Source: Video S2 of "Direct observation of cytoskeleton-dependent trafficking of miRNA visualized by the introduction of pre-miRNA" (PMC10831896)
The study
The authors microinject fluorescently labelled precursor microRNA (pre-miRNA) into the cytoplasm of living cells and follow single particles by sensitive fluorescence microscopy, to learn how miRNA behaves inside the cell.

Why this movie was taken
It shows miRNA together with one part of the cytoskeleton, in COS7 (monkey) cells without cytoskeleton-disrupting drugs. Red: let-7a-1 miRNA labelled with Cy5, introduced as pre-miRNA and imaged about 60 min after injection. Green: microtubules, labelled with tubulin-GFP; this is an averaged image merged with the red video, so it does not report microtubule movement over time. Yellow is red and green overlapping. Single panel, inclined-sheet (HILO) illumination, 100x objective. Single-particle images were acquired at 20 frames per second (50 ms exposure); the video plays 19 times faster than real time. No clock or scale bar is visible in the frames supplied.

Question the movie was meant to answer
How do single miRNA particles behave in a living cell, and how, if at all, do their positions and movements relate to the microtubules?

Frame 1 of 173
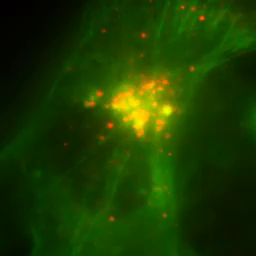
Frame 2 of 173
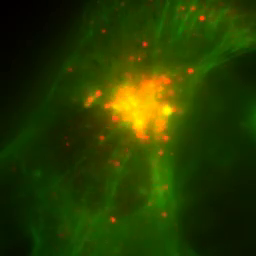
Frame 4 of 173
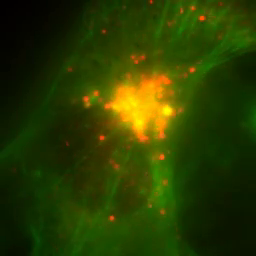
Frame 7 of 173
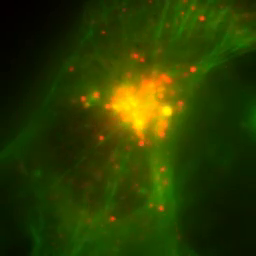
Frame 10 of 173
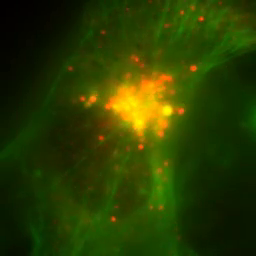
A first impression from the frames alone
One particle passes from long immobility to line-bound shuttling to stepwise outward movement. Frames: a bright particle holds nearly still to about frame 40, loosens, then moves out, in and out again along one narrow line parallel to the neighbouring bundle (about frames 53-84). It later steps further out and stalls (about frames 109-119), and a dimmer spot still farther out (frames 133-143) may be the same one. Each stop lies beside bundles. Inference: a cargo could be anchored at a bundle node, then engage opposing motors, then re-anchor. Immobility and transport would then be states of one particle rather than separate particle classes. This is the best microtubule link in the movie, but the exact filament is not resolved.

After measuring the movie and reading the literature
One miRNA spot jitters, shuttles, then moves outward
One bright microRNA spot jitters in place, then runs back and forth along a straight line about 2.5 micrometres long and later moves further out; whether these are truly separate states of one particle is suggested but not proven by this single track.

The claim I keep is narrow: one let-7a spot (1 of 39 long tracks in this movie) jitters locally and later makes straight, reversing runs. The tests that would establish cause - live tubulin, motor inhibition, removal of microtubules alone - cannot be run here, and the test for separate states came out mixed.

The spot was followed without a gap through frame 101 and by eye and fit to about 127. The link to the dim spot at 132-145 is plausible only. In frames 1-39 it spreads 1.64 px along one direction and 0.70 across, so it is not immobile; near-static neighbours are similarly elongated. In frames 40-84 it spreads 5.06 px along a line at 38 degrees and 0.57 across, going out, back to its starting place and out again. The first reader missed a further return to frame 101 and outward run to 109. It then turns steeply and dwells from 115 to 127. At about 0.16 um per pixel the main runs are 2.2-2.5 um; speeds are unknown.

Neighbours do not share these moves, so drift of the region is excluded. Sliding of one filament is not, since green is one averaged picture. The line is within 6-12 degrees of the bundles, but the last dwell lies in a dark gap.

Is this switching? Step lengths are similar in both phases (0.99 and 1.24 px). The runs exceed shuffled steps over frames 1-101 (p=0.026) but not over 1-127 (p=0.12). The first phase is tighter than its shuffled steps (p=0.011), with a boundary chosen by eye. BIC prefers one random walk (415.0) to two states (424.5), yet a one-state bootstrap never matched the two-state gain (0 of 43). I call switching suggestive.

Elsewhere, strict runs occur in 4 of 39 tracks here, 6 of 42 in the actin movie and 0 of 78 after both cytoskeletons were disrupted; the joint criterion is met by 1, 0 and 0. This supports cytoskeleton-dependent runs, in one cell per condition, without separating microtubules from actin.

The source paper plots a matching unmarked streak in Fig 3C and reports motion classes but no pauses or reversals; Fig S6 gives no time information. RNA granules in axons already show static, oscillatory and moving states with switches, and vesicles show runs and track-bound pauses. What remains is one further example. Anchoring at a node and opposing motors are untested; an organelle may carry the spot, and its halving in brightness suggests it is not a single molecule.

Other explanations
1) One motion type throughout, with the quiet spell and runs as chance stretches: about 0.3. For: lowest BIC is a plain random walk and step lengths are alike. Against: bootstrap and shuffled phase 1. Compatible with back-and-forth transport on a line, but not with separate states. 2) Identity swap before frame 127: about 0.07; after it about 0.25. 3) Bundle or filament sliding with the spot attached: about 0.1. Other spots do not co-move, but green is one averaged image. 4) Drift or codec effects: about 0.02 for the runs; saturation and codec could inflate phase 1 jitter. 5) Spot carried by an endosome or lysosome: about 0.5, untested and compatible with the best explanation. 6) Diffusion in a narrow space beside the bundle: about 0.2, raised because BIC does not reject a random walk along the line; step lag-1 correlation of 0.67 in frames 66-74 speaks against it. 7) Actin track: not excluded; Video S3 removes both systems. Rivals overlap, so the figures do not sum to one.

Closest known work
Nearest opened: PMC6333918 (passages): Cy3-labelled RNA granules in frog axons are static or oscillatory, slow or fast, 'with occasional switches from one state to another', often with Rab5a or Rab7a endosomes. Same behaviour; differs in RNA (total labelled RNA) and cell (axons). What is left as new: one example with injected let-7a in a COS7 cell. PMC10831896 (source, opened): same cell and line; does not follow changes within one particle. PMC12937800 (passages): vesicles switch between runs and pauses, the pauses often along lines and described as microtubule-bound motor-driven states; different cargo. PMC10662051 (abstract only): purified dynein and kinesin-3 reproduce runs, pauses and reversals. PMC5125753 (abstract only): bicoid RNA combines random transport with microtubule-independent anchoring. Searches aimed at P-body motion, axonal precursor miRNA and intracellular single-molecule miRNA imaging did not find those papers, so closer prior work may exist.

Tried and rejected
Rejected: true immobility in phase 1; its elongation as proof of track engagement; drift or shared motion; every stop beside bundles; stall at 109-119. My own earlier claim that state change is shown is withdrawn: BIC 424.5 for two states against 415.0 for one, and the run test weakens to p=0.12 over frames 1-127. My loose counts of 6 of 39 and 21 of 42 shrink to 4 and 6 under the strict rule. In this movie one of the six tracks passes into the bright cluster in the circled frames and another has p=0.29 (row order not matched to test order for the first). Not possible: speed, live microtubules, motor identity.

